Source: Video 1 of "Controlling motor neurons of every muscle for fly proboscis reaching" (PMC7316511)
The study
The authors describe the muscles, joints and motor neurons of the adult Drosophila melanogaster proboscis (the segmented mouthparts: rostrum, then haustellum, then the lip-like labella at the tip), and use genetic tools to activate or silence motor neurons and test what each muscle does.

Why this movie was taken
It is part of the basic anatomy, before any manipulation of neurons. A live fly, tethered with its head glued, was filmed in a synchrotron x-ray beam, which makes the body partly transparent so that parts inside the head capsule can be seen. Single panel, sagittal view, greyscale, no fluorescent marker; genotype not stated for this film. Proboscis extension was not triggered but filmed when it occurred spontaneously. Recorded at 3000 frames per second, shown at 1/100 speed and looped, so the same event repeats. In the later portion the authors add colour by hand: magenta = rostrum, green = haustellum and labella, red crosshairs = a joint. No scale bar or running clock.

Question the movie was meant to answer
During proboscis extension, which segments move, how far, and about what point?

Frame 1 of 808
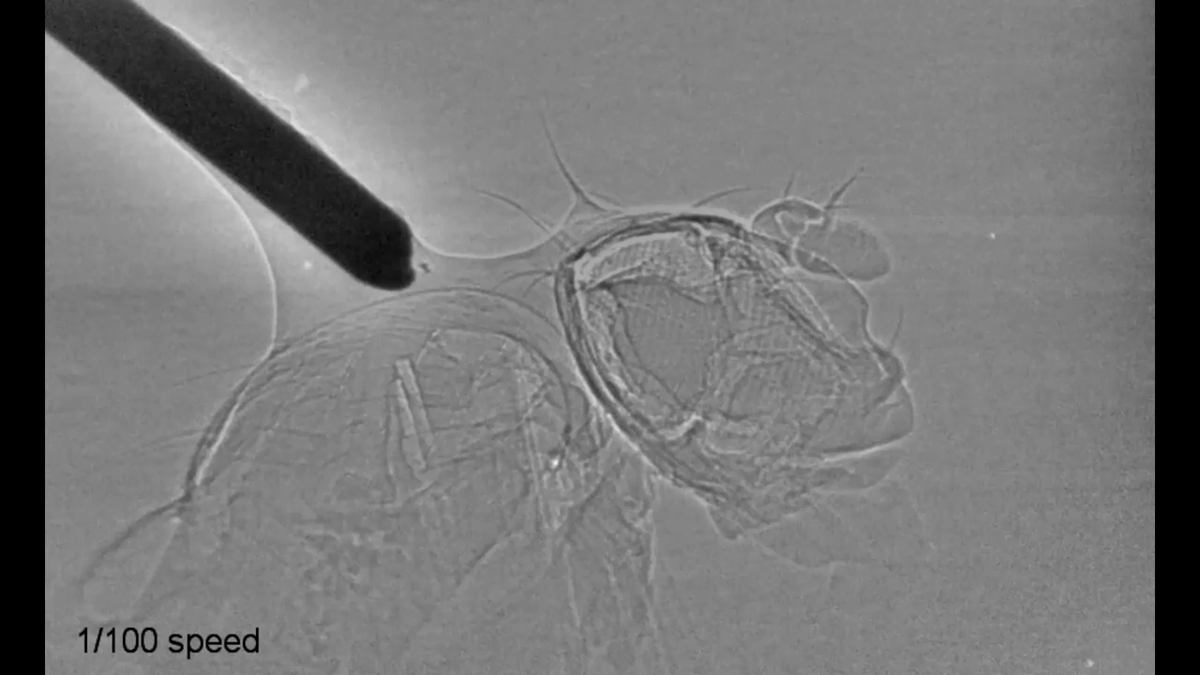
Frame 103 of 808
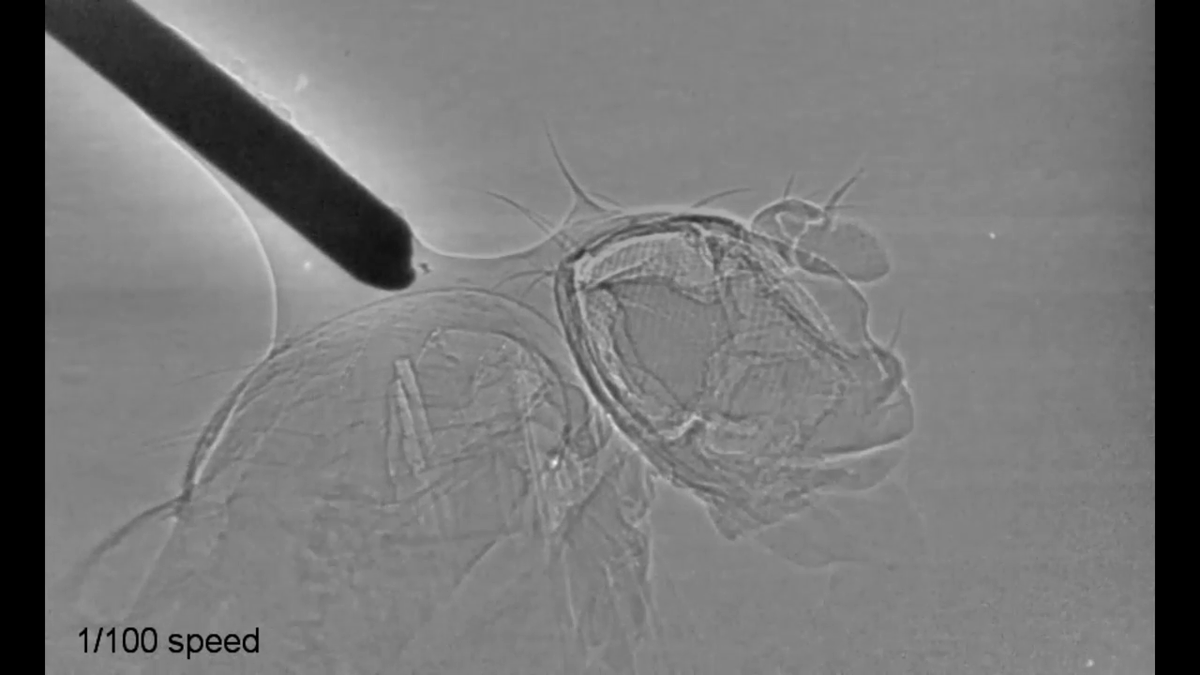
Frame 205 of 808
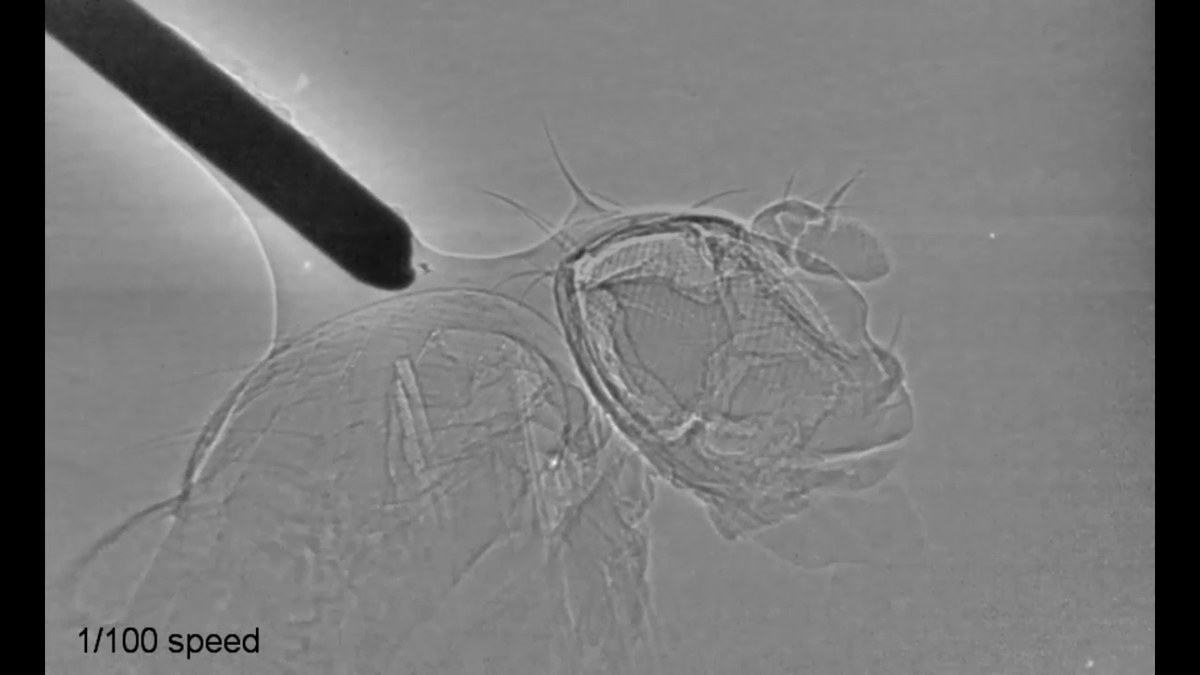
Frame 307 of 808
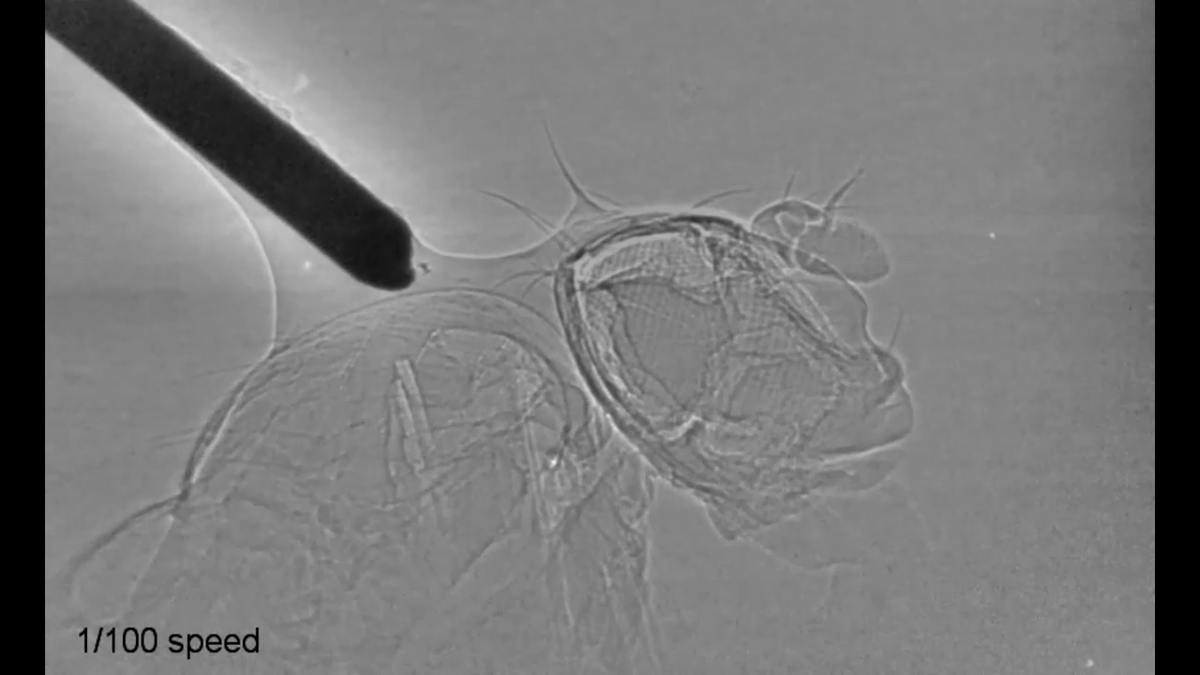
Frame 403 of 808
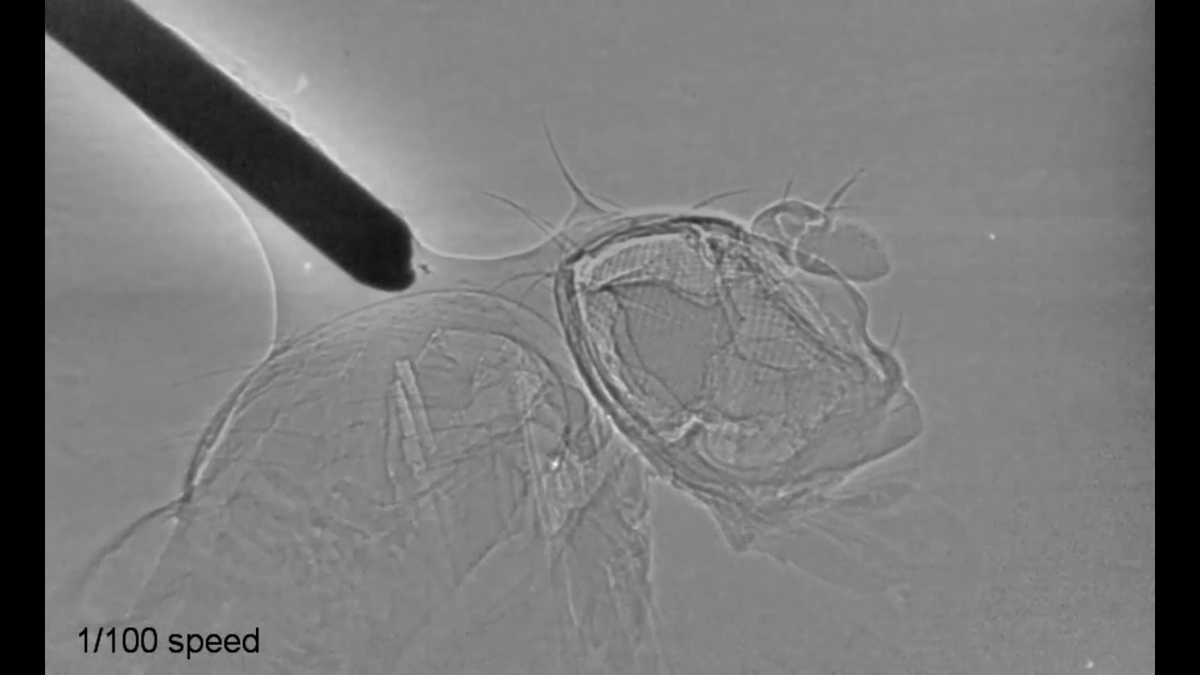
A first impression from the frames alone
The fly is probably beating its wings while it extends the proboscis. Seen in frames: folded texture over the lower thorax comes and goes about every 13 frames (bold at 24, 139, 254, 392 and 645) while thorax and head outlines stay still. With one-to-one frames at 3000 per second this is about 230 per second, close to the roughly 200 per second reported for tethered flies (PMC4339832). Established knowledge: proboscis movement in flight has been linked to tracheal ventilation. Inference: this 'spontaneous' extension may be flight-related rather than feeding-related, so its timing and extent may differ from a feeding reach.

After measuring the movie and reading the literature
Fly extends its mouthparts while beating its wings
In the x-ray film used to show how a fly extends its proboscis, this one fly is also beating its wings about 230 times a second, so the movement was probably filmed in tethered flight, though the film cannot show whether it serves breathing, feeding or anything else.

What cannot be tested comes first. The wing tips are outside the frame, there is one fly and one short event, and nothing records breathing. So the film can show that the wings beat, but not why the proboscis moved.

The movie is one 101-frame clip shown repeatedly, giving about 34 ms of independent data. With every recorded frame recovered from two passes, the hind dorsal thorax (scutellum) swings in 7 of 7 complete cycles at 223-237 Hz. In 7 of 7 cycles a dark straight line also appears in the empty field behind the thorax, always at nearly the same phase of the scutellum's swing; three background boxes have no such rhythm. The ventral texture and a leg share it while background regions stay at shuffle level. The pin and the dorsum beside it do not move at this rate. Beam, camera, compression and whole-tether vibration are therefore poor explanations. The line is best read as a wing seen nearly edge-on.

One part of the first reader's description is wrong: the outlines do not stay still. The scutellum moves about 7-8 pixels each way and the head shakes by about half a pixel at the antenna. This fits flight: the scutellum couples the wings in soldier flies, and in tethered blowflies the glued scutum stays still while flight parts oscillate. The rate is near that of tethered Drosophila.

A further idea mostly failed. The rostrum seems to advance one step per wingbeat, but most of that is head shake. A remainder of 0.15 pixel passes a shuffle test yet lies close to tracking error, so no claim is made from it.

The authors call the extension spontaneous and, in the passages read, do not mention flight for this film, though their introduction cites flight-associated respiration as a use of the proboscis. Figures 1, 2, 6 and 7 do not show the experiment. In two sucrose movies the wings look at rest by eye; in two others they cannot be seen.

The change is modest. The joint anatomy stands. This one extension was probably made in flight, so its small haustellum movement and timing should not be taken as typical of a feeding reach unchecked. Breathing, a reaction to the beam and coincidence all remain open. Filming flying and resting flies with carbon dioxide recorded would help decide.

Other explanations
1) Beam, camera or compression artefact: about 1%. For: codec noise and slow background brightness change exist. Against: 229.5 Hz line score is null in 3 of 3 background boxes, both background regions are at shuffle level, and the pin lacks the rhythm while the scutellum moves 7-8 px.

2) Whole-tether vibration: about 1%. Pin and thorax top share a slow sway of about 0.5 px, about 1.5 swings per clip, but not the 230 Hz motion.

3) Wing buzzing that is not flight (song, warm-up, distress or radiation response): about 8%. Sine song is typically near 140-160 Hz and one-winged (established knowledge, not retrieved), so fits poorly. Against my reading: stroke amplitude is unmeasured, and a beam-induced response cannot be excluded. In PMC3965381 blowflies flew on through exposure but all four died shortly after.

4) Thorax muscle oscillation with folded wings: about 1%. The line outside the body in 7 of 7 cycles argues against it.

5) Extension for feeding, grooming, a beam response, or coincidence with flight: together about 60% of the probability for its cause. Nothing in the film separates these from breathing.

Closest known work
- Nearest opened: PMC7316511 (source, passages read). Same film; cites Lehmann and Heymann 2005 for extension in flight-associated respiration. Left as new: that the fly in Video 1 is itself beating its wings, with its rate. The 2005 paper did not come up in searches and was not read.
- PMC4339832 (passages read): tethered Drosophila flight at around 200 Hz. Similar rate; no proboscis passage returned.
- PMC3965381 (passages read): synchrotron x-ray of tethered blowfly flight at 145 Hz; glued scutum did not move measurably while flight parts oscillated, as here. Different species; no proboscis passage returned.
- PMC8629423 (passages read): scutellum couples the two wings in soldier flies. Explains the scutellum motion; nothing on the proboscis found.
- PMC11418177 (passages read): x-ray study of flight ventilation in hawkmoths, driven by flight muscles expanding air sacs; a different mechanism and animal.

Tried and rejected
- Wingbeat-locked ratcheting of the proboscis. The rostrum track looks like a staircase, one step per wingbeat. A rigid fit to the head predicts 0.61 of the 0.72 px vertical oscillation; 0.15 px remains after subtraction on about 10 px of extension. That remainder, and 0.195 px in x, still beat all 1000 shuffles (p reported as 0.0), so a small non-rigid shake is not excluded; but it is close to the tracker's error, and I make no claim from it.
- Longer rhythm across 808 frames: rejected, the clip repeats.
- The first tracking attempt failed on a function argument and was rewritten. The new tracker returned imposed vertical shifts of 0.3, 1 and 2.5 px as 0.24, 0.81 and 2.38, and horizontal shifts of -0.15, -0.5 and -1.25 as 0.06, -0.48 and -0.84, so small x amplitudes are unreliable.
- Labella and background dust tracks jumped and were not used.
- Automatic rostrum rotation gave 3.2 degrees while the painted overlay turns about 9 degrees; they disagree, so no angle is claimed.
- Extension speed was not compared with the sucrose movies, whose playback speeds and views differ.

